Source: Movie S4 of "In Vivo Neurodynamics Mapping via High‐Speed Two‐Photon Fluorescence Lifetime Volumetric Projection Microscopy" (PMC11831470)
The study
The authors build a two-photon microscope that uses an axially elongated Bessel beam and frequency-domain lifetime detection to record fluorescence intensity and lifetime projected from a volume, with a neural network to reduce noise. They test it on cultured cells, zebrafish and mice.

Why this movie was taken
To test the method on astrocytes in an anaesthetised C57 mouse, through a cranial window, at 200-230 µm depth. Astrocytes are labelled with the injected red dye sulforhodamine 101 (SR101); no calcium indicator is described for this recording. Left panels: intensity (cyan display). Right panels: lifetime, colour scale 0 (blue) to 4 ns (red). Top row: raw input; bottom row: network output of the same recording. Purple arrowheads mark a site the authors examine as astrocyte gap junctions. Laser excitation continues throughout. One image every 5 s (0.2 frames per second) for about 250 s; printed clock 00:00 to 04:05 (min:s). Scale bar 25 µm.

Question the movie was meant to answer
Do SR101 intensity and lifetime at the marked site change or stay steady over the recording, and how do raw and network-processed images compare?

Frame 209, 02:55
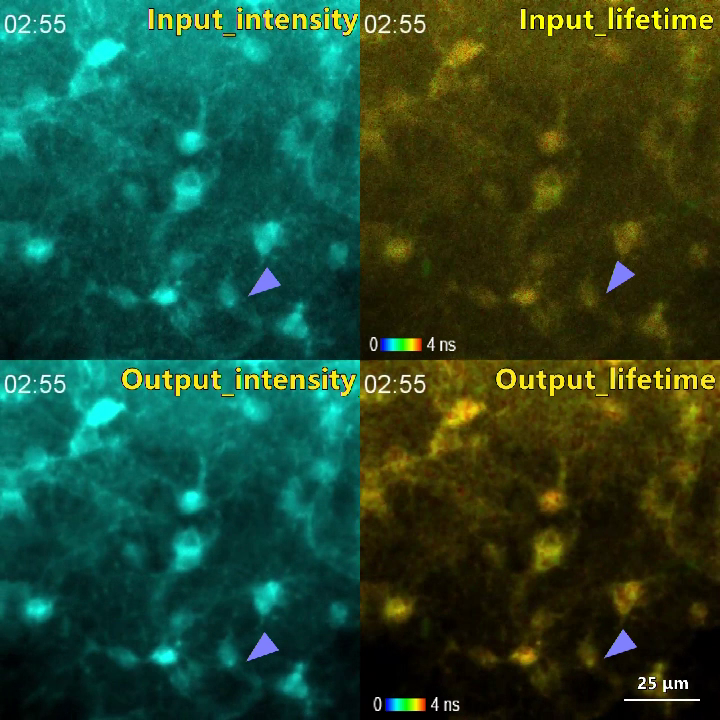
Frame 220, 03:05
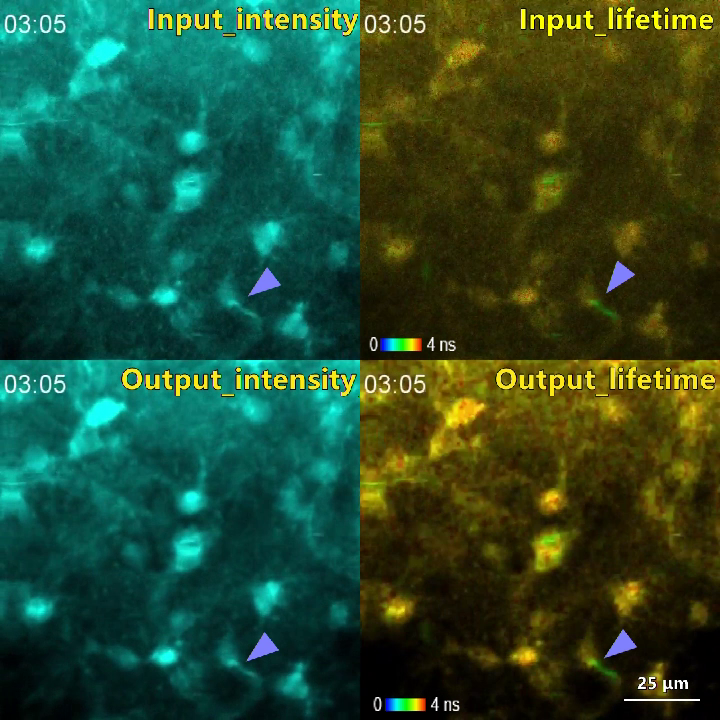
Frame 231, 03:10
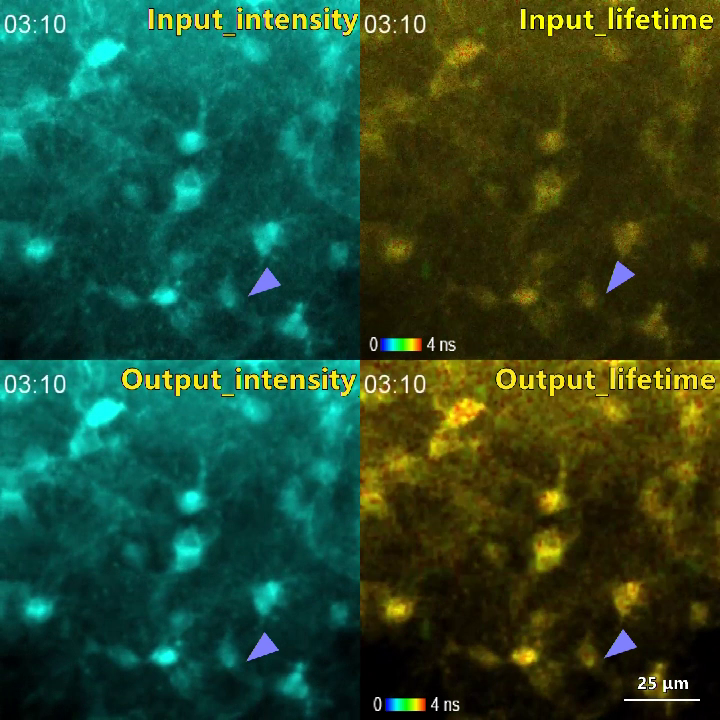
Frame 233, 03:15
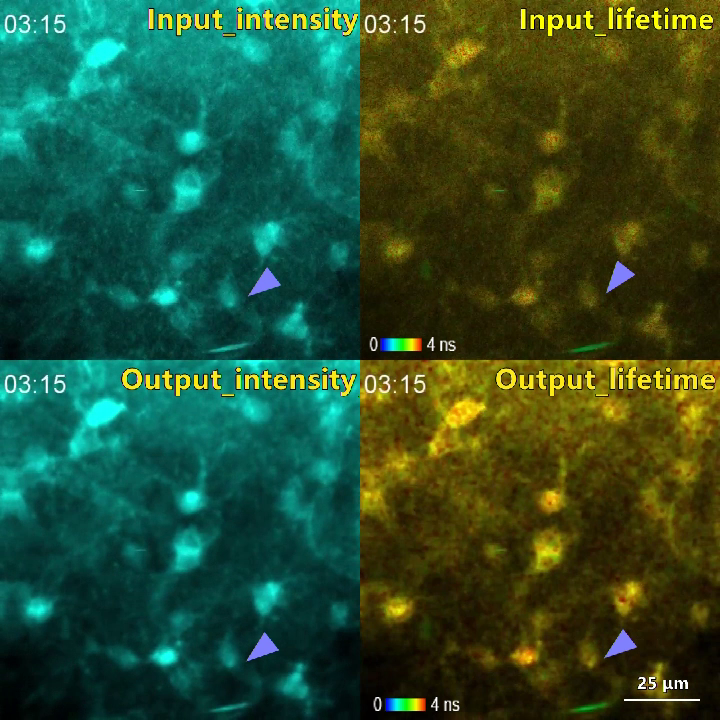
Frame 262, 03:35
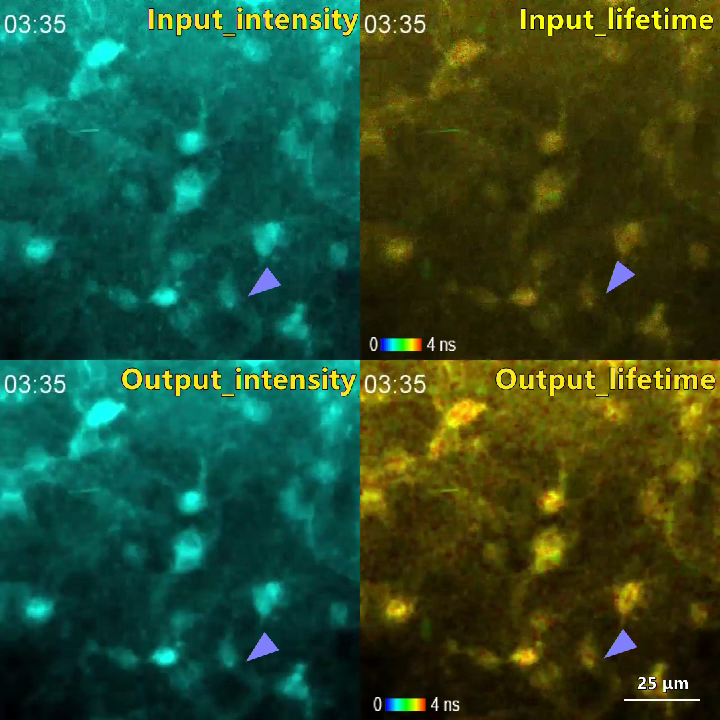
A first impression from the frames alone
The added light in the transients may have a much shorter lifetime than displayed, which reopens red cells or other ultrafast emitters as sources. Seen: at 03:05 the strip is about a quarter brighter and its lifetime drops from about 3.2 to about 2.5 ns. Inference: if the 3.2 ns haze stays underneath, the added fifth of the light must be well below 2.5 ns. Simple intensity-weighted averaging puts it near zero. A phase-based lifetime would give a longer value, perhaps about 1 ns depending on modulation frequency. My notes compared the mixed reading directly with the roughly 0.1 ns emission reported for red cells (PMC5430894), and that comparison was too strict. Scattered light or an autofluorescent cell would also fit. The rarity of events argues against ordinary red cells, which should pass a perfused capillary very often.

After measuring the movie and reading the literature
Flashes fit passing blood cells, lifetime 1-2 ns
Brief flashes that the authors read as astrocyte gap junctions opening fit single fluorescent cells passing along capillaries better, and their own light has a lifetime of roughly 1 to 2.5 ns, shorter than displayed but much too long for ordinary red-cell emission.

Whether the flashes are blood cells cannot be proved here: the recording has no vessel label, no spectrum, no leukocyte marker and no SR101-free control. What can be tested is the lifetime of the added light and where the flashes occur.

A curved strand lights up at the marked site in one image, at 03:05, and is gone five seconds later. The first reader argued that since the steady 3.2 ns haze stays underneath, a fall to 2.5 ns means the added light is much shorter lived, perhaps near zero, which would bring red cells back in.

The first half is right. The second rests on a brightness rise of a quarter, which holds only for a loose outline; in the strand itself it is 1.5 to 1.75-fold. With that rise, unmixing at the paper's 80 MHz gives 1.85 ns. Across all 30 short-lifetime transients the added light is 1.33 to 2.45 ns, median 1.81; none is below 1 ns and 8 are above 2 ns. Synthetic events of known lifetime, including 0.1 ns, are recovered by the same analysis.

The authors' Figure 5D, the check the first reader asked for, agrees in kind. The events move almost straight along g, and the line reaches the single-lifetime semicircle at 0.9 to 1.6 ns. An ultrafast emitter would have pulled s to about 0.42; it stays at 0.47. Some ultrafast light in a mixture cannot be excluded.

The transients fall in 19 of 50 images; 25 of 30 are flattened along the scan line. Stacked, they mark three narrow paths, one through the marked strand. Of the 30, 22 lie within 20 pixels of an event in another image, and later events fall near earlier ones much more than chance allows. Five lie off the paths, three at the bright central soma, and may be something else. Sparse cells in capillaries under a slow scan would look like this, and labelled leukocytes in mouse cortex are described so: distorted by the scan, squeezed by the vessel, recurrent in some capillaries only (PMC9128835). Cell type and the origin of the lifetime are inferred; platelet clumps or dye aggregates remain possible.

The paper plots the spike, the lifetime drop and the phasor shift, and reads them as gap junctions opening. In the passages read it neither subtracts the background nor mentions the other transients. No other movie contains SR101, so repetition across recordings is untested.

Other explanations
1. Ultrafast red-cell emission (0.1-0.15 ns) as all the added light: under 5%. FOR: capillary contents do emit fast (PMC5430894). AGAINST: at g = 0.390 it predicts s = 0.42; Fig 5D shows about 0.47; 0 of 30 events below 1 ns. A mixture of some ultrafast with longer-lived light is not excluded at one frequency.
2. Scattered light or second harmonic: under 3%. The supplement says this system reads harmonic signal near its 300 ps response; 0.5 ns already fails, rms 0.86 ns.
3. SR101 gap-junction opening (authors): under 5%. FOR: the marked strand adjoins an SR101 cell body. AGAINST: the same lifetime drop appears in 30 transients, mostly scan-line streaks, gone in the next image.
4. Detector, electronic or network artefact: about 5%. FOR: most events are flattened along the scan line. AGAINST: raw and output both show them, positions recur, and the 03:05 strand and 00:15 cell are curved two-dimensional shapes.
5. A single 2.5 ns source replacing the haze: about 5%. Lifetime falls on to 1.95 ns where brightness is 2.85-fold.
6. Dye aggregates, debris or platelet clumps in blood (a sub-case of blood-borne bodies): about 25%.
7. Local changes in tissue cells, for the 5 off-path events: open.

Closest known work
NEAREST: PMC9128835 (opened). Labelled leukocytes in mouse cortical capillaries under two-photon: flowing cells appear distorted because of scan limits, cells deform to fit capillaries, some capillaries carry recurrent flow and others none; rhodamine 6G labels leukocytes and platelets. Same: shapes and recurrence on a few paths. Differs: antibody label, no lifetime. Left as new: only the lifetime of the added light, in SR101-injected mouse.
PMC5430894 (opened): human skin capillaries, about 150 ps decay with about 90% amplitude from red cells and plasma. Same: vessel content has its own lifetime. Differs: about ten times shorter.
PMC3324425 (opened): in rat, intravenous sulforhodamine B is gone from vessels by 90 min while astrocytes stay labelled, with similar staining for SR101. No lifetime.
PMC5328990 (opened): limits of SR101 labelling; no circulating-cell lifetime in the passages read.
PMC8395146 (search result only): leukocyte plugging in mouse cortex.

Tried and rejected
Near-zero lifetime for the added light. A single 2.5 ns source. Modulation frequency 40-160 MHz (joint fit 1.5-1.8 ns) and, at 80 MHz, gamma 0.7-2.2 (1.5-2.15 ns) as escapes. Video colour compression as the cause: a synthetic control recovers known lifetimes, though it models only chroma averaging and not full compression. 
Results against or outside my reading: 8 of 30 events are above 2 ns, so '1-2 ns' is not general; 5 of 30 events are off the paths; 23 of 53 detections had no clear lifetime drop, most on bright near-saturated somata, one a weak 145 s event; the 02:15 streak gave about 2.2 ns on 4 pixels and the 01:30 soma about 1.5-1.8 ns near saturation, both left out of the joint fit; the lowest-share pixels give scattered values, 1.0-2.4 ns. Static green patches, e.g. x 66, y 270, are not events.

